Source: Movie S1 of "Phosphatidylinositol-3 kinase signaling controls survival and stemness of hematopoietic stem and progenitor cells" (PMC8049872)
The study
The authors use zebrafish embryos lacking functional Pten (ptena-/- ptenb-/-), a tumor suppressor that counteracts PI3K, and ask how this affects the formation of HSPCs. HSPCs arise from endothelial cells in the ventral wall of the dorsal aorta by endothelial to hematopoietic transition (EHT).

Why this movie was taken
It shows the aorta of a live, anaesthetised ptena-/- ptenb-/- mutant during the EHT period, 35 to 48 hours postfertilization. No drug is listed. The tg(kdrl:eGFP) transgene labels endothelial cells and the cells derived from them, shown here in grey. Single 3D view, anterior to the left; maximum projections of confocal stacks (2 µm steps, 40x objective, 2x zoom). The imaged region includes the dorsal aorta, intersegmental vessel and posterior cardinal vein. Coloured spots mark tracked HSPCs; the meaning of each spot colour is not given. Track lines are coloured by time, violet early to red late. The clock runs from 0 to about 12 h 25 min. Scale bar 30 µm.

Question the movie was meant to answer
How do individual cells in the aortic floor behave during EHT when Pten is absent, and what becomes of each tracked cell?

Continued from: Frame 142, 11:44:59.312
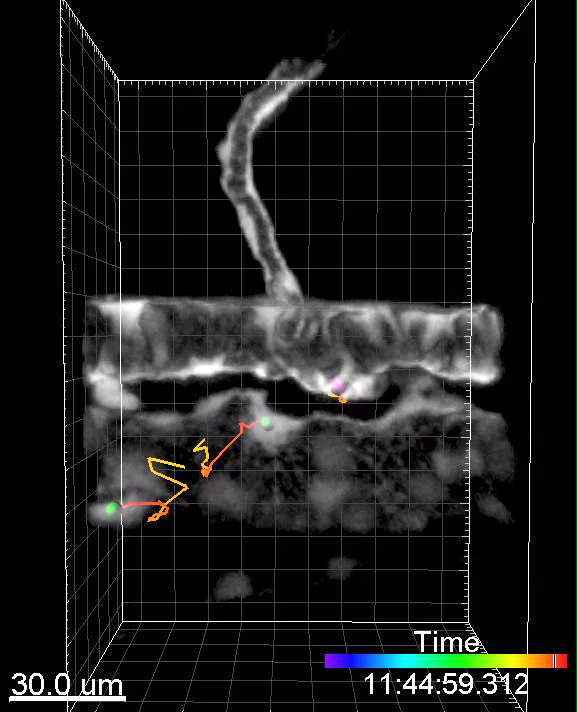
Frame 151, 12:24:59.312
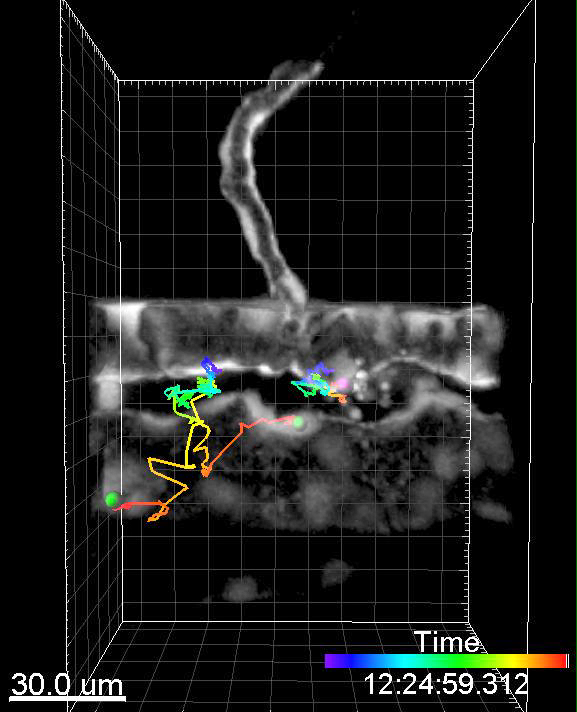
The posterior cell now dies, probably by apoptosis, after twelve hours without completing EHT. Still one bright mass at 11:50, it reaches into the sub-aortic space as a lobed process at 11:55. Separate rounded bodies lie beside it by 12:00, and by 12:10 they are scattered through that space, mostly about 2-4 µm across. By 12:25 fewer and fainter ones remain, perhaps drifting off or being engulfed by unlabelled phagocytes. Nothing here reports caspase activity, and bursting during EHT is also described after runx1 knock-down (PMC6105311). My reading of its prolonged remodelling as a live, contractile cortex thus held only until now. A bright floor strip just anterior to the debris persists, so part of what looked like this cell may be a neighbour; sealing of the floor is unproven.

The second daughter rounds up beneath the vein roof, then elongates and moves about 8 µm posteriorly overall, probably crawling along the wall. The first stays near the vein's anterior lower edge. Both still appear intact.

Pten loss therefore permits EHT and probable division, yet one of two tracked cells dies. Raised PI3K–Akt signalling usually favours survival, so failed detachment may be the trigger, but that is a guess, and wild-type controls are needed.

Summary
In EHT, haemogenic endothelial cells of the aortic floor bend, loosen their junctions and enter the space above the vein while neighbours reseal the wall. In this Pten-deficient embryo the process had begun by 0:00, and the two tracked cells diverged. The anterior cell, already rounded, stayed in the floor until about 3:40 and probably left it by 4:10, beneath an increasingly continuous floor. Its track became two spots by 4:25, nearly 12 µm apart by 4:55, suggesting division, although no furrow was resolved. The probable daughters stayed between aorta and vein for over four hours. One very probably entered the vein by about 8:55 and the other by 9:50; both remained there at 12:25, moving slowly enough to suggest wall adhesion. The posterior cell repeatedly cupped, spread, contracted and probably blebbed from 0:00 without detaching. Still one mass at 11:50, it was shedding rounded bodies by 12:00 and had scattered into them by 12:10, probably by apoptosis.

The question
The movie answers this partly. Without Pten, one floor cell rounds, leaves (0:00 to 4:10), probably divides, and yields two daughters that appear intact in the vein (8:45 to 12:25). The other fails to detach and fragments (11:50 to 12:25). The posterior cell's fate is the clearest, because its debris is visible. Division and vein entry rest largely on tracks and on projections that hide the crossings. The movie shows that Pten is not strictly required to start EHT, and probably not to complete it. Two cells cannot show that Pten loss causes the death or how often it occurs. In the study's companion movies, tracked cells in a mutant given the PI3K inhibitor LY294002 leave the floor without visible breakup, while a wild-type embryo given the same drug also shows fragments. That fits a need for balanced PI3K signalling, but each is one embryo and none is an untreated wild type. Long-term HSPC function is not tested.

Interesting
First, both daughters apparently enter the vein through the same stretch of roof, about an hour apart, after a long wait. The roof may offer a preferred portal, or the first cell may leave an opening. I am moderately confident of the shared site, not of the cause. A VE-cadherin reporter, optical sections and photoconverted daughters would test it.

Second, the posterior cell's cups, bulges and probable blebs reverse for hours before it fragments. Blebbing also occurs in normal EHT, where exit from the cup stage took 5.5 h on average but varied widely (PMC6105311), so the twelve-hour stall is more unusual than the blebs. Junctions that hold may stall EHT and eventually trigger death, or a slow death may cause the stall. The sequence is clear, the cause a guess. A live caspase reporter with a junction marker would order the events; cutting the junctions by laser or inhibiting PI3K could test rescue.

Third, the dark space between aorta and vein widens, from little at 0:00 to roughly 10 µm in places by 11:05. It could provide room for emerging cells, or reflect normal growth or tissue rotation. I am confident of the widening in this view only. Wild-type siblings, a second viewing angle and matrix or mesenchyme markers would distinguish these.

